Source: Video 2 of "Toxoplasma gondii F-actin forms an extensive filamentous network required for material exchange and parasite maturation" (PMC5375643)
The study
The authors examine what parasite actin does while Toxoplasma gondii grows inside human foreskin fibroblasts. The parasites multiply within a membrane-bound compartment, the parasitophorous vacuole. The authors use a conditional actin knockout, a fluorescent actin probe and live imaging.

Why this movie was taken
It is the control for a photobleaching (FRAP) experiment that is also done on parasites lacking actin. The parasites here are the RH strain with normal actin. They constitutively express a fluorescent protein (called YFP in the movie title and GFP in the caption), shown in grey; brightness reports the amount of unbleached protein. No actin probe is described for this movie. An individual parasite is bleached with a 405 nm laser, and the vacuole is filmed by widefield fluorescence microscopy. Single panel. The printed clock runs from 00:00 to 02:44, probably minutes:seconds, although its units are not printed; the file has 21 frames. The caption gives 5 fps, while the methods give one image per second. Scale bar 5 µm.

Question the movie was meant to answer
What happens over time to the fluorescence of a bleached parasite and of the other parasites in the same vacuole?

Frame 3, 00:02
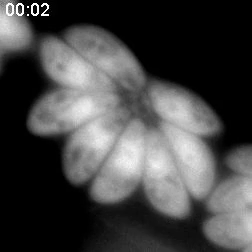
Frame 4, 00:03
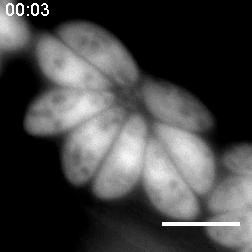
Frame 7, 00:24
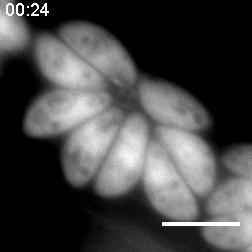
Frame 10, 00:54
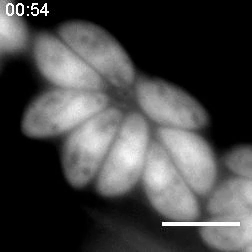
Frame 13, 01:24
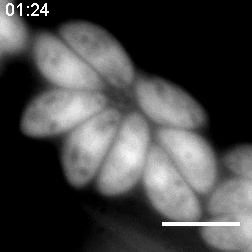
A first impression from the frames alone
The rosette rearranges in the bleaching step and keeps its new shape. Between 00:02 and 00:03 the target and the sibling across the gap shift together by about 0.5-0.6 µm and two siblings swivel by roughly 10°, while parasites outside the rosette stay almost still, so stage drift is a poor explanation. The swivelled siblings do not spring back. Movement of unbleached siblings suggests either a mechanical link, through basal tethers or vacuole packing, or a response of the vacuole to the 405 nm pulse. A brief, lasting displacement could mean that the laser released tension or triggered motility; both are guesses.

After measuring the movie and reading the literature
Bleaching-step jump is probably unrecorded time plus shift
The parasites really are in new positions after the laser step, but the movie's clock conflicts with the published figure and a jump occurs at the bleach in all five bleaching movies checked, so slow shuffling during an unrecorded pause plus a small microscope shift is the likelier cause, though a laser effect is not excluded.

The tests that would decide this, raw timestamps and a mock bleach with the laser off, are not available, so the cause below is inferred from one rosette of eight parasites.

The jump is real. Across the bleach the target moves 0.58 µm, the sibling across the gap 0.51 µm, and the two beside the target turn by about 9° and 8-12°. Image change is eleven times that of the next interval. Two of three objects outside the rosette also shift by about 0.16 µm, so part is probably a common offset; 0.33 µm of relative movement remains.

The first reader's explanations gain interest from the printed one second, which is unreliable. Figure 2A plots points 10 s apart where the movie prints one second, and the target's recovery fits the figure's spacing better (rms 0.59 against 1.94). Methods give no bleach duration.

Two rough internal clocks favour a longer gap. After removing shared motion, seven of eight parasites moved across the jump in the direction they later kept moving. And the dark organelles were reshuffled more across the jump than in the following interval in seven of eight, typically as much as in 60-100 s. Both have an exception: the sibling across the gap later moves the other way, and one bottom parasite shows no extra reshuffling.

Other evidence cuts against a simple gap. Later motion plus a common offset explains about half the step (R² 0.55, leave-one-out 0.40). Organelle patterns in other vacuoles, which missing time should also alter, clearly changed in only one of four patches. All eight parasites moved faster in the first minute after bleaching than later, as a fading laser response might. A change of focal plane could also alter texture. I therefore put unrecorded time plus offset at about 65%, a laser response at 18%, and a microscope reset alone at 15%.

The other movies support something tied to the bleaching procedure. A jump occurs at the bleach in all four other FRAP movies, weakly in one, and in one of them the parasites lack actin; the single unbleached movie has none. This cannot separate the laser from the pause or the stage. Whole-vacuole shifts are leftward in all five, but vertical direction varies between sub-regions.

Figures 2A and 7D show these experiments without mentioning movement. The nearest other paper opened, on CAP, performs similar rosette bleaching; the passages read report protein transfer, not displacement. What is left is a caution: treat this movie's clock, and positions across its bleach, as uncertain. Released tension, triggered motility and tethers are untested.

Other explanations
1. Fast or short-lived laser-evoked response, such as released tension (about 18%). FOR: coincides with the bleach; internal motion faster in the first six 10-s intervals than later in 8 of 8 parasites (for example target 0.050 against 0.036, sibling across the gap 0.027 against 0.014 µm), as a relaxation would give; part of the step is unexplained by later motion; texture drops are clearer in the rosette than in other vacuoles. AGAINST: the clock is unreliable; 'left' hardly turns yet its organelles reshuffle; the actin-knockout movie (n=1) also jumps, which weakens an actin-dependent cause but not a passive one. No inhibitor or laser-off control.

2. Stage or focus reset alone (about 15%; likely as part). FOR: 2 of 3 outside references shift together; whole-vacuole shifts are leftward in 5 of 5 FRAP movies; sharpness drops in Videos 1 (0.043→0.031) and 10 (0.028→0.017). A new focal plane could change texture and apparent shape. AGAINST: translation cannot give 0.33 µm of relative motion; main-movie sharpness changes only 0.0100→0.0105; in-plane blur up to 3 px keeps texture correlation at 0.93 or more, though this does not test imaging a different depth. The vertical direction is inconsistent: in Video 1 the lower-left parasite moves down (+2.55 px), and one fit of Video 5 gives +0.5.

3. Basal tethers rather than crowding: not testable here; both predict correlated neighbours.

4. Tracking noise (<2%): jump visible by eye and 11x the next interval.

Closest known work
PMC5375643 (source; passages and figures opened): same data; step visible in Figure 2A, not remarked.
Nearest opened paper outside the source: PMC6785269 (CAP; passages). Same kind of FRAP on eight-parasite rosettes, bleach at 3 s, 1-s images. The passages report protein transfer, not displacement; its videos were not viewed.
PMC5477499 (Myosin I/J; passages): three pre-bleach images, two 488 nm bleaches, images every 5-10 s; reports connectivity, not displacement.
PMC6147133 (abstract only): scission from residual bodies and disordered vacuoles.
PMC3415426 (abstract only): bleaching during capture.
No paper found reports laser-induced rosette movement (titles and abstracts only). What is left as new is a methods caution about this movie's clock, not a biological finding.

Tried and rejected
Whole-frame phase correlation showed almost no shift although the step is visible, because fixed overlays dominated. First tracking ellipses failed for one sibling (53.9° over frames 3-21); replaced in a check. One control script failed on a software argument, redone in a check. A claim that all jumps point up-left was narrowed to leftward whole-vacuole shifts, because sub-regions disagree vertically. Neighbour-vacuole texture as proof of a gap: mixed, 1 of 4 patches. In-plane blur as a stand-in for refocusing: not decisive. Pre-bleach motion as baseline: too short (RMS 0.036 µm in 2 s).

